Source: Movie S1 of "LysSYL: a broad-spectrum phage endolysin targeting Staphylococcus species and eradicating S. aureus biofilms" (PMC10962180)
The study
The authors isolate a phage, SYL, that infects methicillin-resistant Staphylococcus aureus, produce its endolysin LysSYL as a recombinant protein in E. coli, and test what it does to bacteria in culture, in biofilms and in infected mice. Endolysins are phage enzymes that act on the peptidoglycan of the bacterial cell wall.

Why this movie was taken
It is the real-time confocal observation of S. aureus USA300 cells treated with LysSYL; a companion movie shows cells given PBS buffer instead. The related fixed-time assay used mid-log cells and LysSYL at 4×MIC (128 µg/mL); the dose for the movie is not stated separately. Single panel: a grey background that looks like transmitted light, with a red channel for propidium iodide, which stains bacteria with damaged membranes. The staining kit also contains SYTO9 (green, intact cells), but no green is evident in the two frames checked. No clock or scale bar is visible; the frame interval is not stated.

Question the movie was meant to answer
Does propidium iodide staining of the bacteria change during exposure to LysSYL, and if so how, when and in which cells?

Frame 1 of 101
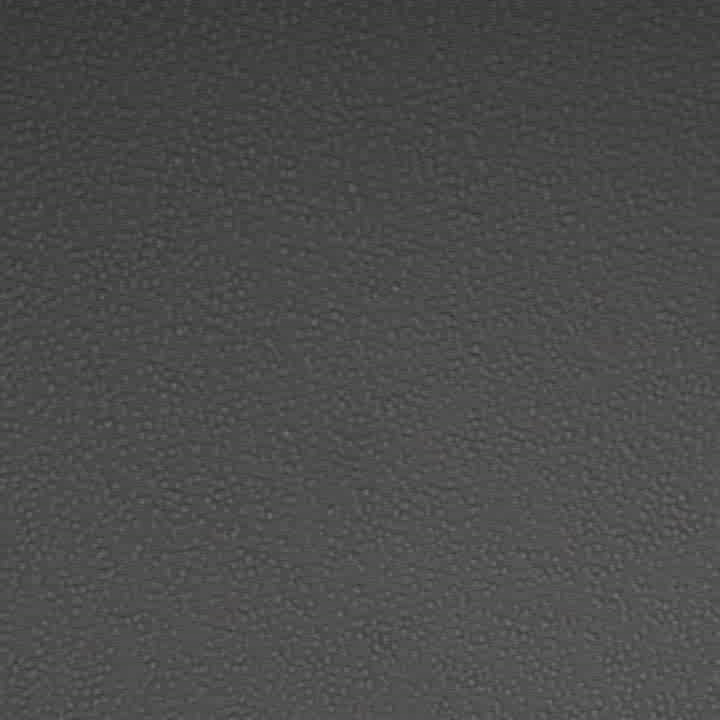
The bacteria start with no clear propidium iodide signal: a dense lawn of several thousand S. aureus USA300 cocci, lying singly and in small groups, shows only as relief in transmitted light. Each coccus is held in shape by a thick peptidoglycan wall, glycan strands cross-linked through short peptides and, in this species, pentaglycine bridges, without which the cells cannot withstand their internal turgor (PMC6428869). That turgor is high, commonly taken as about 2 MPa, or 20 atmospheres (PMC12607732).

LysSYL comes from a phage that normally cuts this wall from within to release its progeny. Added as purified protein, it reaches the wall from outside, because Gram-positive cells have no outer membrane in the way. If it cuts enough bonds, the unsupported membrane should bulge and tear. Propidium iodide, which intact membranes exclude, could then enter, bind nucleic acid and fluoresce strongly, so its signal reports membrane failure, one step downstream of wall cutting.

The frame cannot show whether LysSYL has already begun cutting, since a partly digested wall could still hold. Single cells are too coarsely rendered here to rule out a few that were already stained, so the dead fraction at the start is not known.

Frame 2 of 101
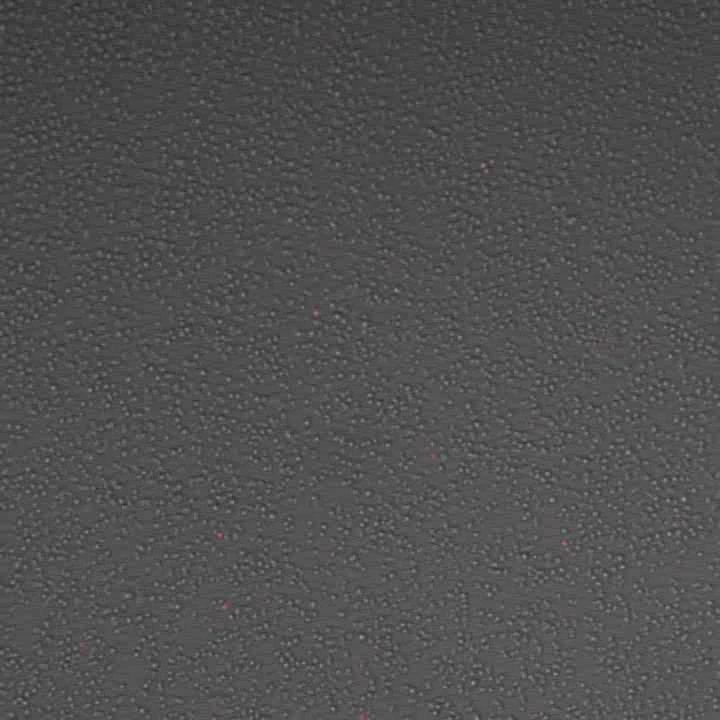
A handful of cocci, fewer than about ten among thousands, now carry propidium iodide, so their membranes no longer exclude the dye, while no stain is detectable in nearly all their neighbours. The positive cells are scattered across the lawn, and most are faint. That fits failure cell by cell rather than a front of enzyme spreading from one side.

If LysSYL is responsible, these are probably the cells whose walls gave way first. Cocci in one culture differ in wall thickness and division stage, and a freshly split septum may be a weak point, though division stage cannot be read here. The alternative is the small fraction of dead cells found in most cultures. The first frame was rendered less sharply, so they may already have been stained, and the PBS-treated companion culture also opens with a few dozen stained cells. A continuing rise in positive cells would favour the enzyme; a constant few would favour prior death. The unstained cocci show no evident lysis.

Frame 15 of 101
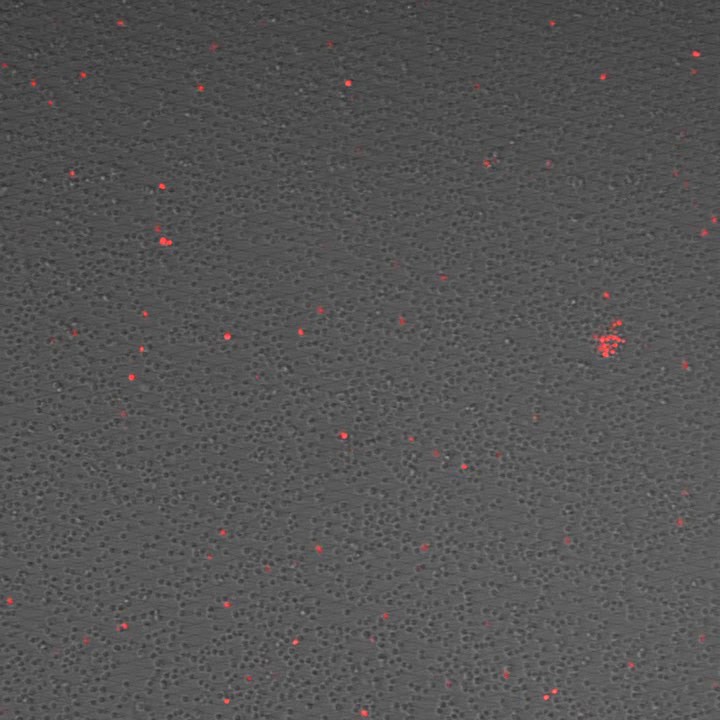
More cocci are now visibly permeable to propidium iodide: about 75 scattered cells and one tight clump are stained, though nearly all of the lawn still excludes the dye. Most of these came up together within the first few frames after the last note, when the picture was also changing, so some 40-50 were probably permeable already. PBS-treated cells show about the same number, near 40, so this first group is best read as the culture's ordinary dead fraction.

The later additions are more telling. The count climbs from about 50 to 75 over the second half of the interval, with single cells lighting up beside unstained neighbours, while the PBS culture stays near 45. That favours the start of new membrane failure, plausibly from LysSYL wall cutting, although the numbers are still small.

The clump holds perhaps twenty stained cells, which may share history or local conditions. Many other stained cells dim toward the end, just as the lawn switches from bright to dark cocci. The shared timing points to focus rather than loss of nucleic acid, and the dark cocci are not evidence of lysis.

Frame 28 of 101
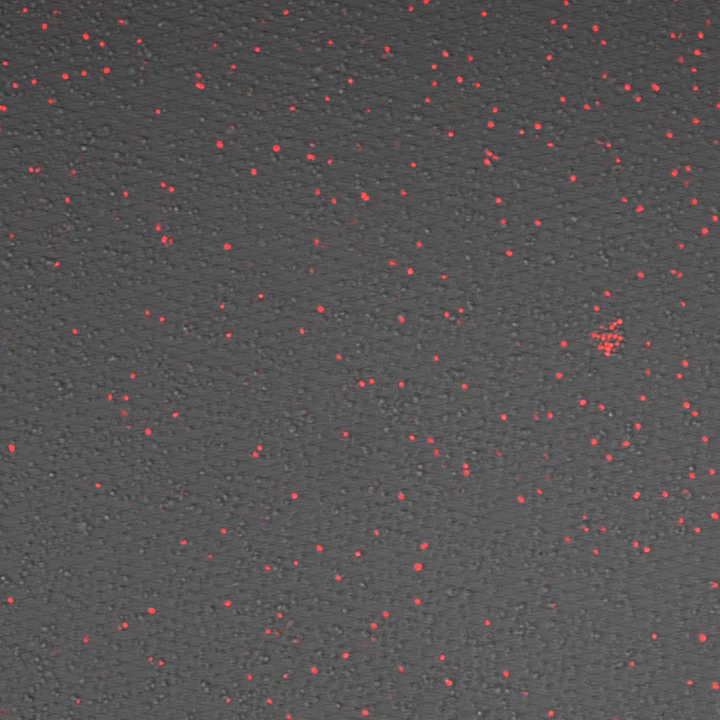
Membrane failure is now spreading steadily through the lawn: propidium iodide-positive cocci have risen from about 75 to about 260, with no plateau, although most cells still exclude the dye. Focus changed early in the interval and brought a few cells into view, but the count kept climbing after it settled, which rules out a fixed dead fraction. PBS-treated cells imaged for as many frames number only about 50 positives. Most newly stained cocci reach near-full brightness within a few frames beside unstained neighbours. This fits gradual wall cutting by LysSYL that each cell tolerates until its weakened mesh no longer supports the membrane, whose failure is then abrupt, though wall cutting itself is not visible.

New positives are about twice as dense on the clump's side of the lawn as on the other, so local enzyme concentration or cell state may set when failure begins. They do not radiate from the clump, whose membership changes little.

Most cocci that had dimmed brighten again as focus returns, and all but a few of the early positives are still stained. A small minority remain fainter, perhaps from lost nucleic acid or a different depth.

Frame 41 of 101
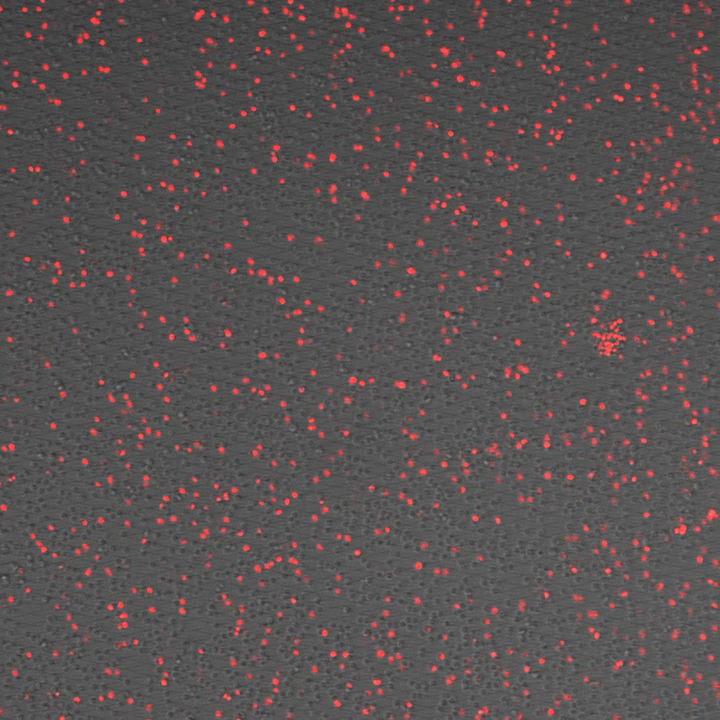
Membrane failure is accelerating: propidium iodide-positive cocci have more than tripled, from about 260 to about 900, although most cells remain unstained between them. The count had already nearly doubled by mid-interval while focus was steady, then steepened further as new positives appeared across the lawn. This delayed surge fits cumulative wall damage. If LysSYL must cut many bonds before the mesh yields to turgor, few cells fail early and many then approach the limit together. Focus shifted in the second half, so part of the jump may be cells coming into view, but it cannot explain the earlier doubling.

The side away from the clump, sparse before, is catching up: its outer third has gained about fourfold while the clump-side third has tripled, though it is still the sparser of the two. The earlier unevenness therefore looks more like a difference in timing than lasting protection, perhaps from local enzyme exposure.

More than nine in ten earlier positives still hold their stain. Permeabilised cocci apparently keep much of their nucleic acid rather than emptying at once.

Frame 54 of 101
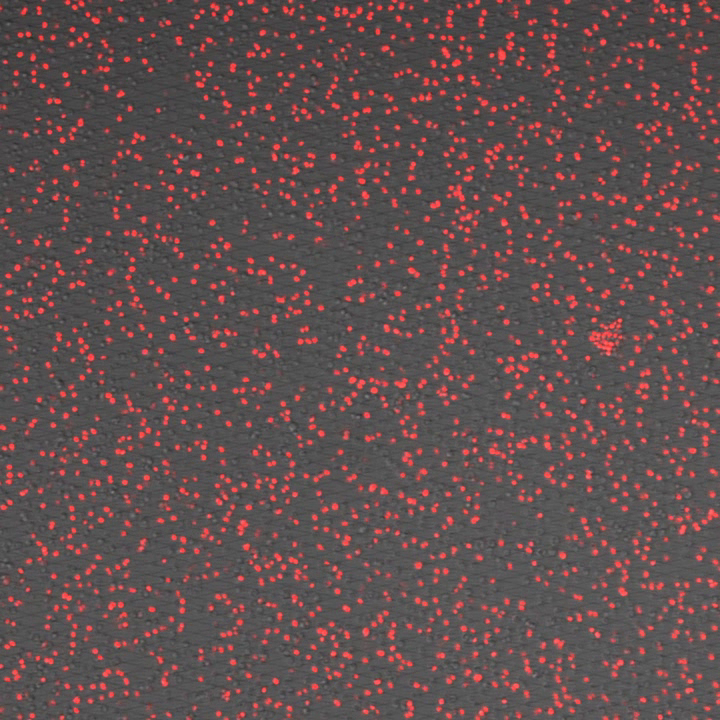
Membrane failure has become common across the lawn: propidium iodide-positive cocci have roughly doubled, from about 900 to about 1,900, and are now spread fairly evenly. This is about half of the cocci that could be made out early on. The focus shift came early and the count kept climbing through the more stable frames that followed, so the surge is real. The proportional increase is smaller than before, but about 1,000 cells were added, against some 630 in the previous interval. With fewer unstained cocci left, each survivor's chance of failing has risen, roughly doubling, as expected if LysSYL damage accumulates in every wall.

New positives fill gaps between older ones, including neighbours in pairs and short rows, without an advancing front. Most older positives stay in place and remain stained, so permeabilised cocci still seem to retain nucleic acid within a remnant of the cell.

Fewer unstained cocci are discernible. Many have become positive, but defocus hides others, so unstained lysis cannot be inferred. PBS-treated cells carry only about 60 positives at the same frame, so dye or light exposure alone does not account for the rise.

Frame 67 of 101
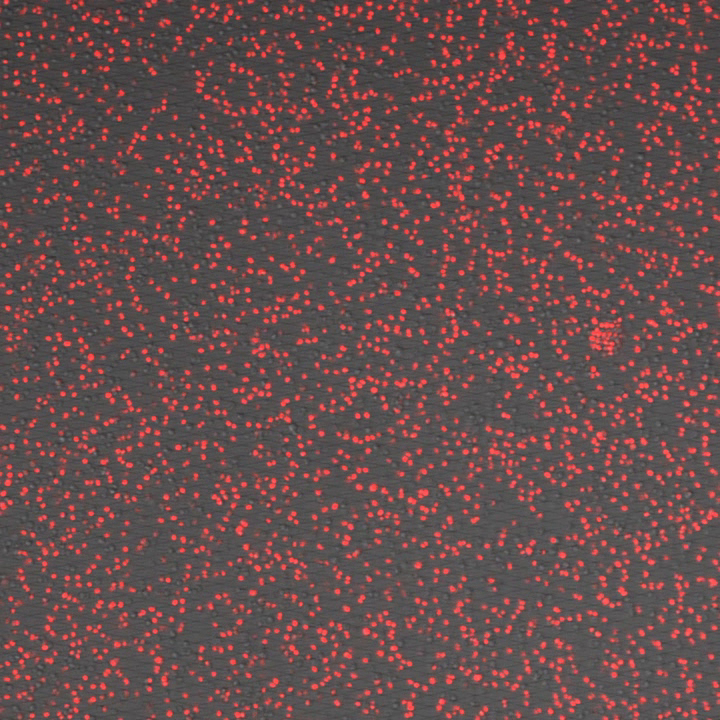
Membrane failure continues without a clear plateau: propidium iodide-positive cocci have risen by nearly 40%, to about 2,700, and unstained cells remain between them. Fewer cells were added than in the previous interval, as expected when the susceptible pool shrinks. Against the number of cocci visible early on, the share of survivors that failed was at least as large as before, so the remaining cells are not obviously resistant. Defocus hides how many unstained cocci are left, so that share is approximate.

New positives appear singly and beside older ones, filling sparse patches across the lawn without a moving front. This still fits LysSYL weakening many walls in parallel, with the later cocci probably having thicker walls, lower turgor or less bound enzyme. The clump has also gained stained members along its edge, so it contained cocci that resisted longer than their neighbours.

Nearly all older positives keep their place and, on the whole, their brightness. Loss of the permeability barrier is therefore still not followed by emptying or disappearance of the cell remnant.

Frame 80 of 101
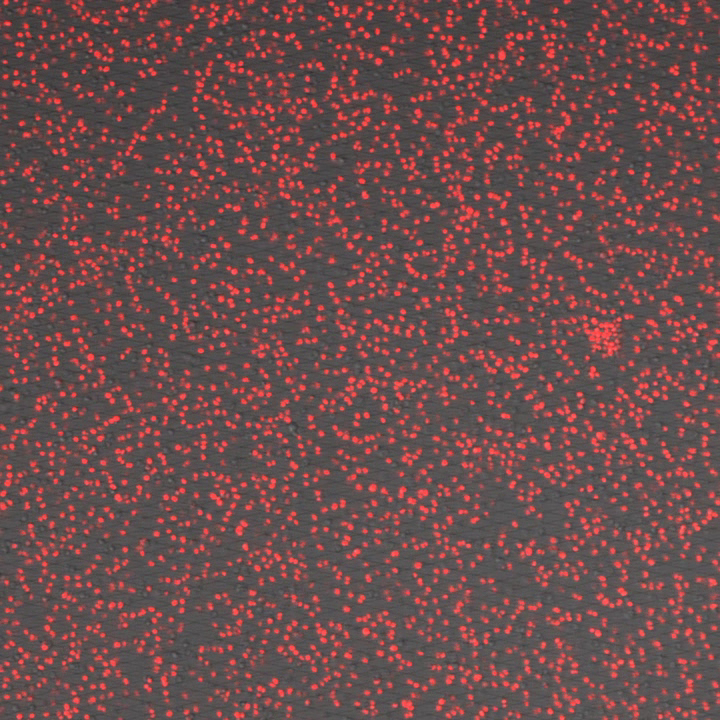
Membrane failure continues but is slowing: propidium iodide-positive cocci have increased by about a sixth, to about 3,100, a much smaller gain than before. New positives are scattered through the remaining gaps. Most are already nearly as bright as the older ones, so each late failure still seems to open the cell fully rather than let dye seep in slowly. Focus varies within the interval, but the count rises steadily through it. The slowing fits LysSYL running down a shrinking pool of susceptible cocci; loss of enzyme activity is an alternative. Some unstained cocci are still discernible, so killing cannot be called complete.

The clump has filled in and brightened, its stained area up by about a third and its members now packed side by side. It held some of the earliest positives yet is still gaining late ones, perhaps because close packing limits enzyme access to some cells, or because their walls differ. Nearly all older positives stay in place and stained, so the permeabilised remnants still hold nucleic acid.

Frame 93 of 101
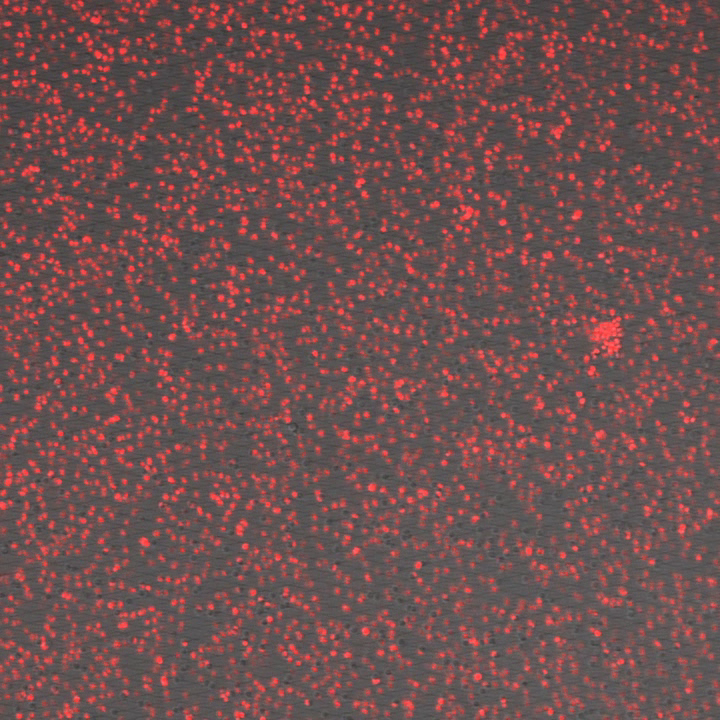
Membrane failure is near a plateau. Propidium iodide-positive cocci rise by only about 4-5%, to some 3,250, and the count is flat over the last few frames. Most susceptible walls have therefore probably already yielded, although fading LysSYL activity would look similar.

The later dimming is probably not a burst of nucleic acid loss. Many stained cocci blur and fade together, most strongly on the clump's side and in the lower lawn, yet hold their places and remain countable, which fits drifting focus. Leakage should instead follow each cell's own time of failure.

The clump stays bright and gains a few more stained members at its margin, while its cells blur together, perhaps because they are stacked at several heights. Small dark cocci without evident dye are clearer among the stained ones. They may be survivors with intact membranes or remnants emptied of nucleic acid, so the dye alone cannot establish complete killing.

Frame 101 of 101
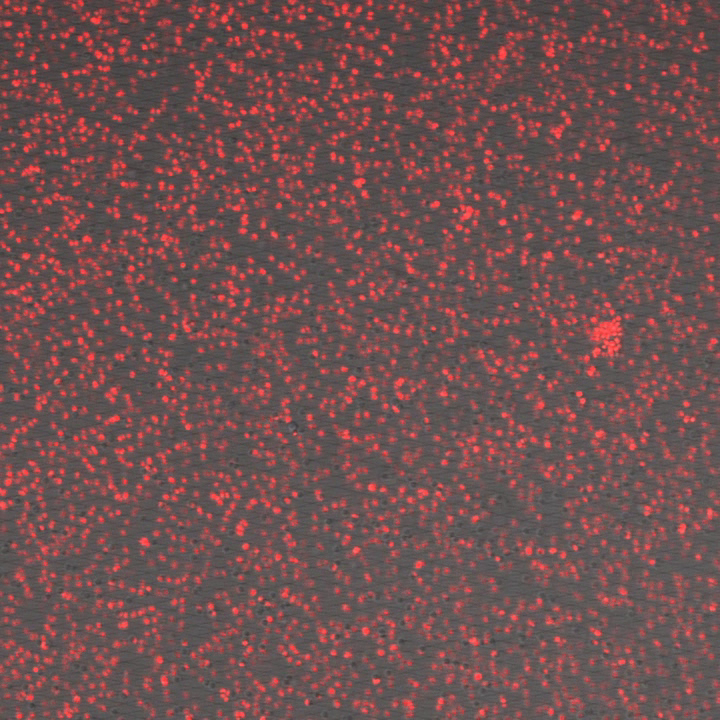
The lawn ends the movie with most detectable cocci permeable to propidium iodide, about 3,250-3,300 of them, and a net gain of only about 1% over this interval, so the plateau holds, although it covers too few frames to prove that membrane failure has stopped. Stained cocci dim and blur midway, then recover in the same places to about their brightness at the start of the interval. Nucleic acid that had leaked out would not return to the same cells, nor would bleached dye recover so uniformly, so the reversal strengthens the focus explanation. The permeabilised remnants still hold stained nucleic acid in place, including in the packed clump.

Small dark cocci without evident dye persist among them, perhaps one to three hundred, so survivors remain possible. Over the movie, the few early failures, mid-course surge and late slowing fit LysSYL weakening many walls in parallel, each membrane yielding at its own time. PBS-treated cells end with fewer than about a hundred positives in a similarly dense lawn, so the mass failure goes with the enzyme treatment. The dye reports that final failure but not the wall cutting.

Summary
The thick, cross-linked peptidoglycan wall of *S. aureus* restrains a membrane under high turgor. LysSYL, added from outside, is expected to cut that wall until the membrane yields, letting propidium iodide reach nucleic acid. The movie shows only this last step. Times are frame numbers because the interval is not stated.

Frames 1-3 are too poorly rendered for a true starting count. Some 40-50 cocci, including part of one clump, were positive by frames 4-9, much as in PBS-treated cells, so these were probably dead beforehand. The count then reached about 75 at frame 15, 260 at frame 28, 900 at frame 41, 1,900 at frame 54, 2,700 at frame 67 and 3,100 at frame 80, levelling off near 3,250. Cells failed individually across the lawn, without a moving front. Most stained cocci stayed in place and kept their stain, so permeabilisation did not quickly empty or disperse them. This course fits many walls weakening in parallel, each membrane failing at its own time.

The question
Yes: propidium iodide staining rises greatly during exposure. Beyond the initial background it starts in a few scattered cocci (frames 9-15), climbs most steeply around frames 41-60, reaches half its final level near frame 50, slows by frame 80 and is near a plateau from about frame 88. It reaches most detectable cells, both single cocci and the clump. The clump's side led the far side by several frames early on, and the difference disappeared by about frame 67.

In the PBS companion movie the count goes only from about 35 to about 75-100 in a similarly dense lawn over the same number of frames. The rise therefore goes with LysSYL rather than with dye or light alone, provided the two movies were taken alike. Focus shifts make counts approximate, elapsed time is unknown, and small dark cocci without evident dye remain at frame 101. Wall cutting is not seen directly.

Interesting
1. Single cocci usually went from faint to bright within one to three frames, yet the population took some 45 frames to go from a tenth to nine tenths of its final count. Each failure is abrupt, but its timing varies widely between neighbours. Wall thickness, division stage or bound enzyme may set each cell's tolerance. The spread is clear; its cause is a guess. Tracking single cells with a fluorescent D-amino acid wall label and tagged LysSYL could test this.

2. Stained cocci mostly persisted as discrete bodies to frame 101, nearly all still stained. Membrane failure may precede, or occur without, complete wall breakdown, leaving remnants that hold nucleic acid. I am confident of the persistence, less so of the remnant's structure. Electron microscopy at matched times, with DNA release assays, would help.

3. The clump held some of the earliest positives yet gained members until at least frame 80, and small dark cocci remained unstained at the end. Packing may limit enzyme access, and the dark cells may be survivors or emptied remnants. I am moderately sure of the late filling, as stacking and focus interfere, and unsure about the dark cells. Confocal stacks with tagged enzyme, then washout and regrowth, could distinguish these.

